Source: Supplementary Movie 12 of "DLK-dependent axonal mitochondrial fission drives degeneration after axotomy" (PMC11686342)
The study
The authors grow glutamatergic neurons from human iPSCs (i3Neurons), cut single axons with a two-photon laser, film the part of the axon still joined to the cell body, and test what the kinase DLK (dual leucine zipper kinase, MAP3K12), known from axon injury responses, does there.

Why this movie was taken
It is the DLK knockout (CRISPR/Cas9) half of a pair; the other movie shows wild-type neurons. Neurons carry a GFP targeted to mitochondria (green), so the green objects along the axon are mitochondria; the axon itself is not labelled. They were plated in the centre of the dish so that axons grow outwards, and were 10-14 days old. Single panel, one field. By the methods, five images are taken before the cut, then imaging continues for about 5 min, one image every 5 s. The printed clock runs from 00:00 to 05:20 (read as min:s, although labelled sec). Scale bar 25 µm. The cut site is not marked in this file.

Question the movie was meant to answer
In neurons lacking DLK, what happens, if anything, to the number, length and shape of axonal mitochondria after the axon is cut?

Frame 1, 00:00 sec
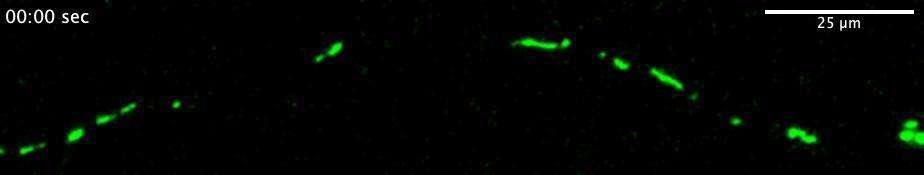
This is a single human i3Neuron axon without DLK, seen only through its mitochondria; the axon is inferred from their single file over about 150 µm. Axonal mitochondria supply ATP and buffer calcium. From other work, kinesin and dynein carry some along microtubules while many stay docked, and their length reflects a balance between Drp1-driven fission and mitofusin/OPA1-driven fusion. Cutting an axon lets calcium in and depolarises it, which can drive mitochondria to divide or round up within minutes. DLK is an axonal MAP3K that signals injury through JNK, so the knockout tests whether any rapid mitochondrial response needs it.

By the methods this is a pre-cut image, so it serves as the baseline. The population is already mixed: tubules of roughly 5 µm or more, one stretch reaching about 9 µm that may be two organelles end to end, lie among short rods and dots near 1 µm. They are unevenly spaced, with one stretch of nearly 30 µm almost empty. At one edge, three rounded mitochondria about 2 µm wide sit side by side, probably in a varicosity or where another neurite crosses. Round shapes here therefore precede injury and cannot later be credited to it. One frame cannot show which mitochondria move.

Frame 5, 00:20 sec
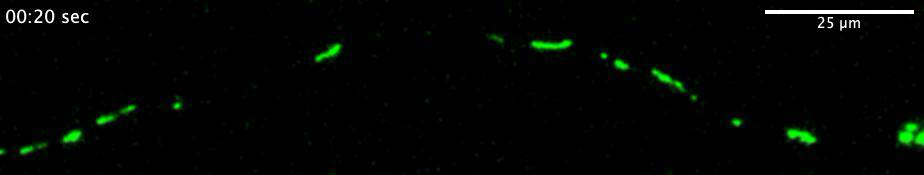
Before any cut, the DLK-less axon is already moving a minority of its mitochondria while the rest stay put. By the methods, these 20 s complete the five-image baseline. The earlier 9 µm stretch now proves to be at least three organelles: a thin, dim mitochondrion peels off one end and travels about 3-4 µm, slowly at first, then with one step of roughly 2 µm in 5 s. That speed fits motor-driven microtubule transport, but with the cell body's direction unmarked, kinesin and dynein cannot be told apart.

The bright tubule beside it slides about 2 µm the other way and by 15 s joins a stationary dot, without a visible gap. This may be fusion, but simple contact or overlap would look the same without evidence of content mixing. Most others hold position and shape, probably docked, so DLK is not needed for this basal motility. Later drops or rises in count must be judged against such contacts and separations.

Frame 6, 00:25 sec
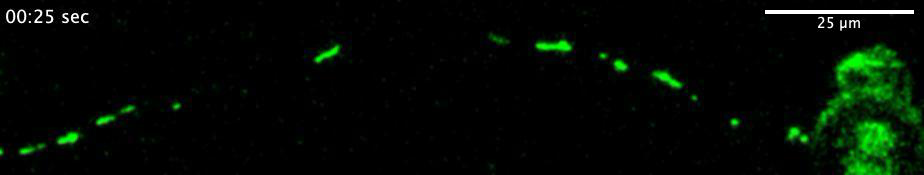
The axon has now been cut. A glowing patch about 17 µm wide replaces the three rounded mitochondria, which are probably destroyed or hidden. The patch is most likely laser-damaged, autofluorescent material, perhaps around a cavitation bubble, and should not be counted as mitochondria.

Just beside it, a rod of about 5-6 µm, already two-lobed before the cut, has become two short bodies. Local calcium entry could drive such division without DLK, but heat, mechanical tearing or two neighbours parting would explain it equally well. Farther away the mitochondria stay in file and none breaks. The midway tubule that met a dot before the cut now has a thickened wound-side end and measures about 6.3 rather than 7.0 µm; further overlap with that dot or the start of a contraction could cause this. The tubule nearest the wound is about 5.6 µm, just below its baseline range of 5.8-6.6 µm. So no axon-wide fragmentation is visible by this first post-cut image.

Since the study films the part joined to the cell body, the soma probably lies away from the patch. The dim mitochondrion was therefore probably moving retrogradely, by dynein, and the bright tubule anterogradely.

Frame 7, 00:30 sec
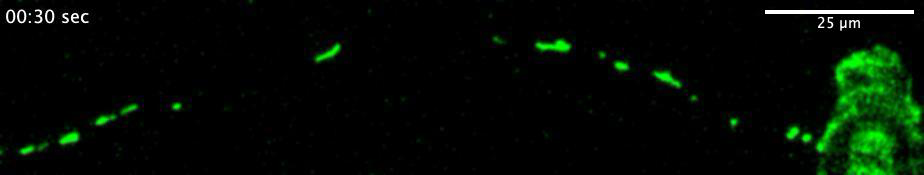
Within about 5-10 s of the cut, the DLK-less axon's mitochondria have still not broken into pieces along its length. The tubule nearest the wound (about 5.4 µm) and the midway one (about 6.1 µm) are slightly shorter than before the cut, while the one farthest from the wound stays near 5 µm. In a wild-type axon filmed in the same study, several tubules next to the wound are already in pieces at this delay. The lack of breaks here is therefore suggestive, though the tubules also lie nearly 30 µm or more from the patch, where any calcium signal may arrive later and weaker.

The two short bodies beside the wound persist, with a clearer gap. This supports their being separate organelles, but not whether fission or laser damage parted them. The dim mitochondrion that earlier travelled looks shorter, about 2 rather than 3 µm; in something so faint, tilt or focus could explain this. The glowing patch has reshaped and its arched rim has spread, which fits a bubble or loose damaged material better than surviving organelles.

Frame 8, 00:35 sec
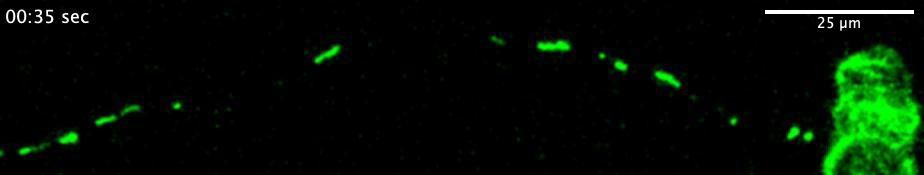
About 10-15 s after the cut, the DLK-less axon has begun to shorten its nearer mitochondria without dividing them. The tubule nearest the wound measures about 5.0 µm, down from about 6.3 µm before the cut, and the midway one about 5.8 µm, down from 7.0 µm. Both are also slightly thicker, which favours a real change of shape, perhaps calcium-driven contraction or swelling, over dimming. The third long tubule, roughly twice as far from the wound as the midway one, stays at about 4.9 µm. No tubule shows a new gap.

The two short bodies beside the wound stay apart and move slightly farther from each other, so they behave as separate organelles. One tiny dot nearer the wound has faded almost to background, but it was already faint, so a focus shift or bleaching is as likely as loss. The dot at the soma-side edge also varies from image to image without clear movement.

The damaged patch changes most: its interior brightens and its lower arch reshapes within 5 s, probably as heated or autofluorescent debris shifts around a bubble.

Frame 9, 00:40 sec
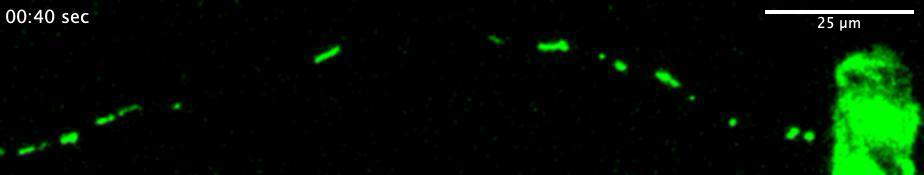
At 15-20 s after the cut, the axon lacking DLK still holds its mitochondria in the same file with no new division, but the nearer tubules go on shortening. The one nearest the wound is now about 4.8 µm and the midway one about 5.5 µm, while the tubule farthest from the wound keeps its 4.9 µm. The change thus appears earlier near the injury, as expected if a signal spreads from it, though two or three tubules are few to judge by. One thin soma-side mitochondrion instead stretches by almost 1 µm toward the wound, thinning as it does so; this may be a motor tugging one end.

The two short bodies beside the wound neither rejoin nor divide further. The tiny mitochondrion between the wound and the nearest tubule is visible again in the same place, so its fading was only a brief dimming, most likely focus, and single-frame changes in count need this caution.

The damaged patch brightens until its centre saturates while keeping its outline. Autofluorescent debris is probably gathering or moving into focus, so this says nothing about surviving mitochondria.

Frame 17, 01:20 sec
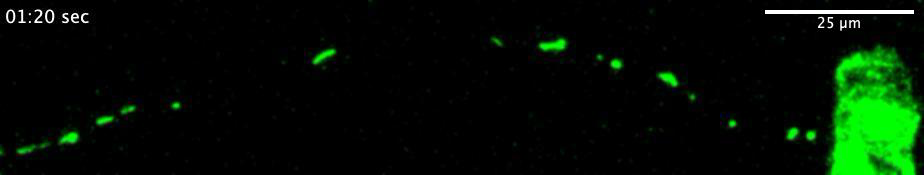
About a minute after the cut, the DLK-less axon still shows no mitochondrial fragmentation, but all three long tubules are shortening. The one nearest the wound contracts from about 4.8 to 4.0 µm, with one end staying thick, and sheds no visible piece; the midway one goes from about 5.5 to 4.9 µm. The third, nearly 90 µm from the wound, holds 4.9 µm until about 01:00 and then falls to 4.4 µm. That delay fits a signal moving retrogradely from the cut, such as calcium or depolarisation, acting on mitochondrial shape without completing fission; nothing here reports the signal itself.

The thin soma-side mitochondrion that had stretched draws back by about 00:55 to roughly its pre-cut 3 µm, so this is a recoil and not a division.

One small mitochondrion creeps almost 1 µm toward the soma in 40 s while the larger ones nearby keep their centres. That is much slower than a motor run and too local for the whole axon to be retracting, so it is probably loosely docked and being nudged or weakly pulled.

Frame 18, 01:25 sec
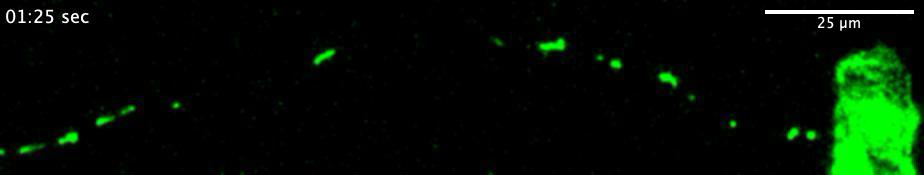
At about 60-65 s after the cut, the axon lacking DLK keeps its mitochondria in the same number and order, and none visibly divides or rounds up. The tubule nearest the wound holds its roughly 4 µm over this single step and the two nearer the soma change by no more than a few tenths of a micrometre. One 5 s step is too short to tell whether the slow shortening of the past minute has paused.

On the soma side, two neighbouring short mitochondria now show a narrower gap between them, by a fraction of a micrometre. Slight stretching or movement toward each other could explain this, but it is within baseline flicker and does not show fusion. Some small mitochondria dim without moving, which suggests focus or signal fluctuation rather than lost membrane potential or content.

The damaged patch keeps its area and overall brightness, so nothing suggests that damage is still spreading from the wound.

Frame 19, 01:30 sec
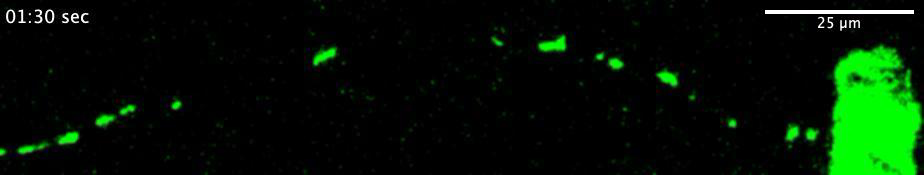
About 65-70 s after the cut, the mitochondria of the DLK-less axon keep their number, order and positions, with no visible division, fusion or rounding. The two short bodies beside the wound remain apart, and no tubule opens a gap. So more than a minute of possible calcium entry and Drp1 recruitment has still not produced axon-wide fragmentation.

Mitochondria, background and damaged patch all brighten together in this one image. A change in illumination or detection explains that better than any gain in mitochondrial GFP or recovery of membrane potential, and it makes every organelle look slightly longer. The long tubules' apparent lengths here, about 4-5 µm, therefore cannot be read as regrowth. For the same reason the thin soma-side mitochondrion's faint tail, now nearly reaching its neighbour, is not good evidence of fusion.

The damaged patch saturates further and its dark pockets shrink, which the same brightening accounts for without any movement of debris.

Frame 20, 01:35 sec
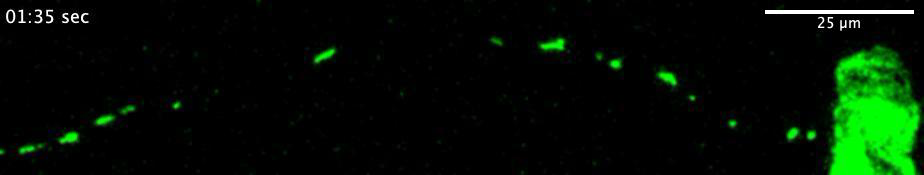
About 70-75 s after the cut, the DLK-less axon keeps its mitochondria in the same number, order and positions, and none visibly divides, fuses or rounds up. The two long tubules nearer the soma stay elongated, and the one nearest the wound keeps its shape. The whole field is dimmer than 5 s ago, so the slightly slimmer outlines probably reflect signal level, not constriction or lost membrane potential.

The thin soma-side mitochondrion's faint tail pulls back from its neighbour as the signal falls, which supports reading its near-contact as a brightness effect and not fusion. The tiny mitochondrion beside the tubule nearest the wound brightens in place against this trend, most likely through focus. The two short bodies beside the wound remain apart.

The damaged patch returns to the brightness and texture it had before the one bright image, with the same outline, so the damage has neither spread nor receded.

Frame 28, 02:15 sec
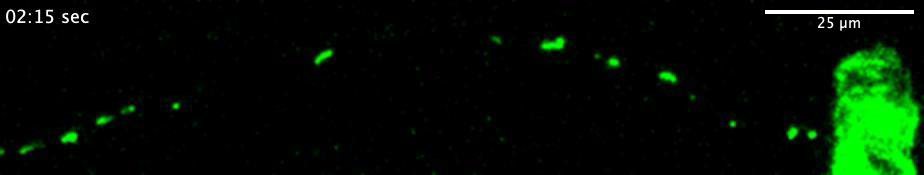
Nearly two minutes after the cut, the DLK-less axon has still not divided its mitochondria: number and order are unchanged, and nothing becomes round. Yet the tubules keep shortening slowly. The one nearest the wound goes from about 3.9 to 3.4 µm and the one farthest from it from about 4.1 to 3.6 µm, while the midway one holds near 4.3 µm. Drp1-driven fission triggered by early calcium entry should have had time to show, so a failure to divide, though not to change shape, is becoming likelier; one axon cannot tie this to DLK alone.

The midway tubule, probably the one that met a dot before the cut, keeps the thick wound-side end it has had since the cut, beyond a slight waist without a gap. That suggests continued contact or fusion; the waist could also be early constriction or focus. A small mitochondrion drifts about 0.4 µm toward the soma.

The thin soma-side mitochondrion's faint tail returns by 01:40 and persists without general brightening. It is therefore probably a real thin extension, not the brightness effect I proposed.

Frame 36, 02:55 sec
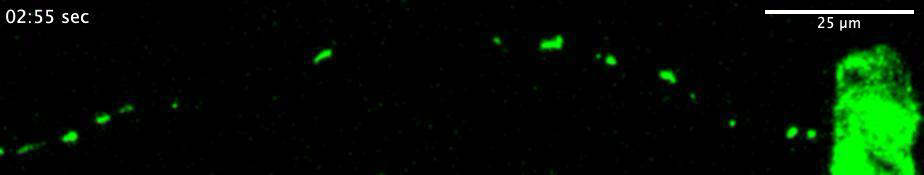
About two and a half minutes after the cut, the DLK-less axon still keeps its mitochondria in the same number and order, with no lasting division, fusion or rounding. The midway tubule's waist has not deepened into a gap after another 40 s, which weakens early constriction as its cause and favours one uneven organelle or two in stable contact. The three long tubules each lose a further 0.2-0.4 µm, to about 3.2-3.9 µm. The shortening is now slower than in the first minute, and dimming may add to it.

On the soma side, the thin mitochondrion looks like two dots at 02:20 but is continuous again by 02:30, so this was flicker and not fission. A small dot beside it dims in place late in the interval, probably through focus; one organelle's dimming is not evidence of lost membrane potential.

The small mitochondrion that crept earlier moves about another 0.5 µm toward the soma, closing on a fainter, nearly stationary dot. The larger mitochondria around it stay put, so this is probably a weak local pull, not axon retraction.

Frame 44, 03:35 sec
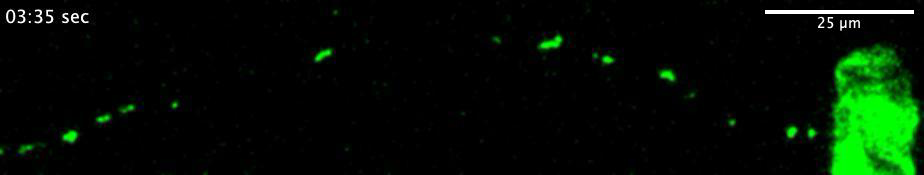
Just over three minutes after the cut, the DLK-less axon still keeps its mitochondria in the same number and order, with no lasting division, fusion or rounding. The midway tubule looks slimmer at times, and its upturned wound-side end varies in outline, but no gap opens. The long tubule nearer the soma also stays elongated, so neither behaves as if Drp1 were completing a division.

The small mitochondrion that crept earlier moves about another 0.5 µm toward the soma, mostly by 03:15, then stalls. Its fainter neighbour now shifts slightly the same way, so the two keep their gap instead of meeting. Both may be pulled by the same local stretch of cytoskeleton; the tubules on either side barely move, which still argues against axon retraction.

The soma-side dot that dimmed earlier brightens again in place by 03:00, supporting focus over lost membrane potential. The thin mitochondrion's tail comes and goes, most likely from signal level or focus, not fission.

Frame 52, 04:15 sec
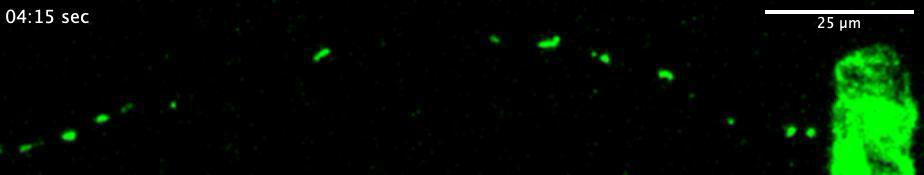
Nearly four minutes after the cut, the DLK-less axon still keeps its mitochondria in the same order, and none shows a lasting division, fusion or rounding. The midway tubule varies in outline, but no gap opens at its waist. The soma-side mitochondria brighten and dim in place, including the thin one, whose fading in the last image is no larger than earlier flicker.

The long tubules now measure about 3-3.5 µm, and the one nearest the wound about 2.8 µm, against roughly 5-7 µm before the cut. They lose little within this interval, so the shortening has nearly levelled off. A gradual loss of signal trims their faint ends, but that should cost only about half a micrometre, so most of the change is probably real contraction without division.

The creeping small mitochondrion moves another 0.4 µm toward the soma. Nearly all the others, including the bodies beside the wound, shift about 0.1-0.25 µm the same way, which points to slight field drift more than axon retraction. The mitochondrion at the soma-side edge fades as this drift carries it out of view, so its disappearance is not a loss.

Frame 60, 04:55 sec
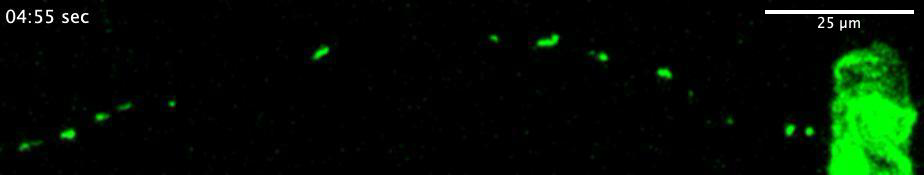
About four and a half minutes after the cut, the DLK-less axon still keeps its mitochondria in the same order, with no lasting division, fusion or rounding. The midway tubule stays about 3.5 µm long with its waist unbroken. The tubule nearest the wound broadens briefly at 04:40 but returns to its earlier outline, so it is not swelling progressively. The earlier shortening has thus largely stopped, with the tubules intact.

The thin soma-side mitochondria look beaded in some images and continuous in others, again without a stable gap. A small mitochondrion between the wound and the nearest tubule fades sharply only in the last image. Similar fading has reversed before, so I would not count it as lost.

The creeping mitochondrion has almost stalled relative to its neighbours. Nearly all the mitochondria, including the bodies beside the wound, shift together by about 0.2 µm, so the slight field drift continues.

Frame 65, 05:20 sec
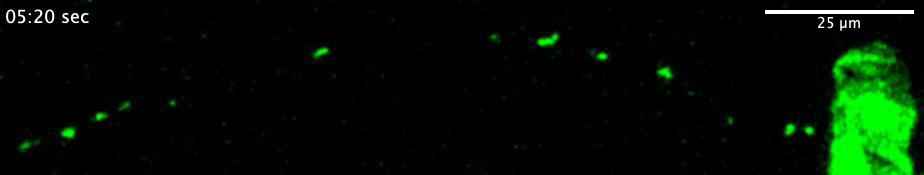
Almost five minutes after the cut, the DLK-less axon ends the movie with its mitochondria in the same order and no lasting division, fusion or rounding. The midway tubule remains about 3.5 µm long with its waist unbroken, and the formerly creeping mitochondrion keeps its gap from its faint neighbour. The long tubule nearest the soma looks slightly shorter in the last image, but it also dims.

The small mitochondrion that faded at 04:55 partly recovers by 05:00, is clearly bright again in the same place at 05:10, then dims once more in the last image. Repeated recovery in place fits focus or signal fluctuation on a slowly bleaching organelle, not its loss, and no fragments appear beside it. A second, fainter mitochondrion next to the nearest tubule now hovers near background and can no longer be followed reliably.

The mitochondria thus show no fission wave, yet the long tubules end at about 2.7-3.6 µm against 5-7 µm before the cut. This fits DLK being needed for rapid injury-induced division, while shortening proceeds without it; without a calcium readout and more axons, this one cannot establish either.

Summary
Mitochondria in this DLK-less human axon ride microtubule motors or stay docked, and their length reflects fission, fusion and swelling. Before the cut (00:00-00:20), a dim mitochondrion separates from a neighbour and runs about 3-4 µm, while the adjacent tubule slides the other way and joins a dot; most others stay put. The cut appears by 00:25 as a glowing patch, probably damaged autofluorescent material, which hides or replaces three rounded mitochondria. Beside it, a rod becomes two bodies, but it was already two-lobed, so neighbours may simply have parted.

No fragmentation wave follows through 05:20: mitochondria stay in order without lasting new gaps. They do change shape, though. From just after the cut, the tubule nearest the wound shortens from about 6 to 2.7 µm and the midway one from 7 to 3.6 µm, both thickening slightly. The tubule nearly 90 µm away holds about 4.9 µm until 01:00, then falls to about 2.8 µm. Most of the shortening is over by three minutes. One small mitochondrion creeps toward the soma, and long-range runs are not seen after the cut.

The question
The movie answers much of the question for one axon. Number: after the cut, mitochondria neither multiply nor lastingly divide (compare 00:35 with 05:20). The only candidate division, beside the wound at 00:25, could be mechanical. One mitochondrion leaves view at the soma-side edge by drift, and faint ones flicker or dim. In the paired wild-type movie the count instead rises from about 12-14 to 20, with long tubules breaking within about 10 s of the cut and farther ones later. Length: the main tubules lose roughly two fifths to more than half of their length; halving the signal would account for only about half a micrometre, so most of this is probably real. Shape: tubules become shorter and stubbier, and the midway one keeps its waist. This fits a DLK requirement for widespread fission, but not for shortening. That wild-type axon began with tubules of up to about 20 µm, so the two are not matched, and one axon of each cannot prove it.

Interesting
First, the tubules shorten without visibly dividing, the farthest one last. A retrograde signal such as calcium could contract or swell mitochondria independently of DLK and separately from fission. Another wild-type axon of the study, whose tubules nearest the wound divide at once, also shortens some distant tubules without visible division. My confidence is moderate that the shortening is real and low about its cause. In other injured axons, mitochondrial shortening needs Drp1, and injury-induced fission needs calcium uptake by the uniporter [PMC8209475]. Uncut, equally illuminated axons, a calcium reporter and Drp1 inhibition in DLK-knockout axons would separate contraction from hidden fission.

Second, a small mitochondrion creeps about 3 µm toward the soma from 00:35 to 05:20, well beyond the roughly 0.5-0.8 µm shared drift, and its spacing from a fainter neighbour narrows from about 3.5 to under 2 µm. Weak dynein pull or local cytoskeletal strain could cause it. The movement is fairly certain, the cause is not; dynein inhibition with labelled microtubules would separate them.

Third, the only clear runs precede the cut. Injury might arrest transport, for example through calcium acting on Miro's EF-hands, which is known to stop axonal mitochondria [PMC4211407], but with so few movers my confidence is low. Kymographs from many cut and uncut axons, with calcium-insensitive Miro1, would test it.

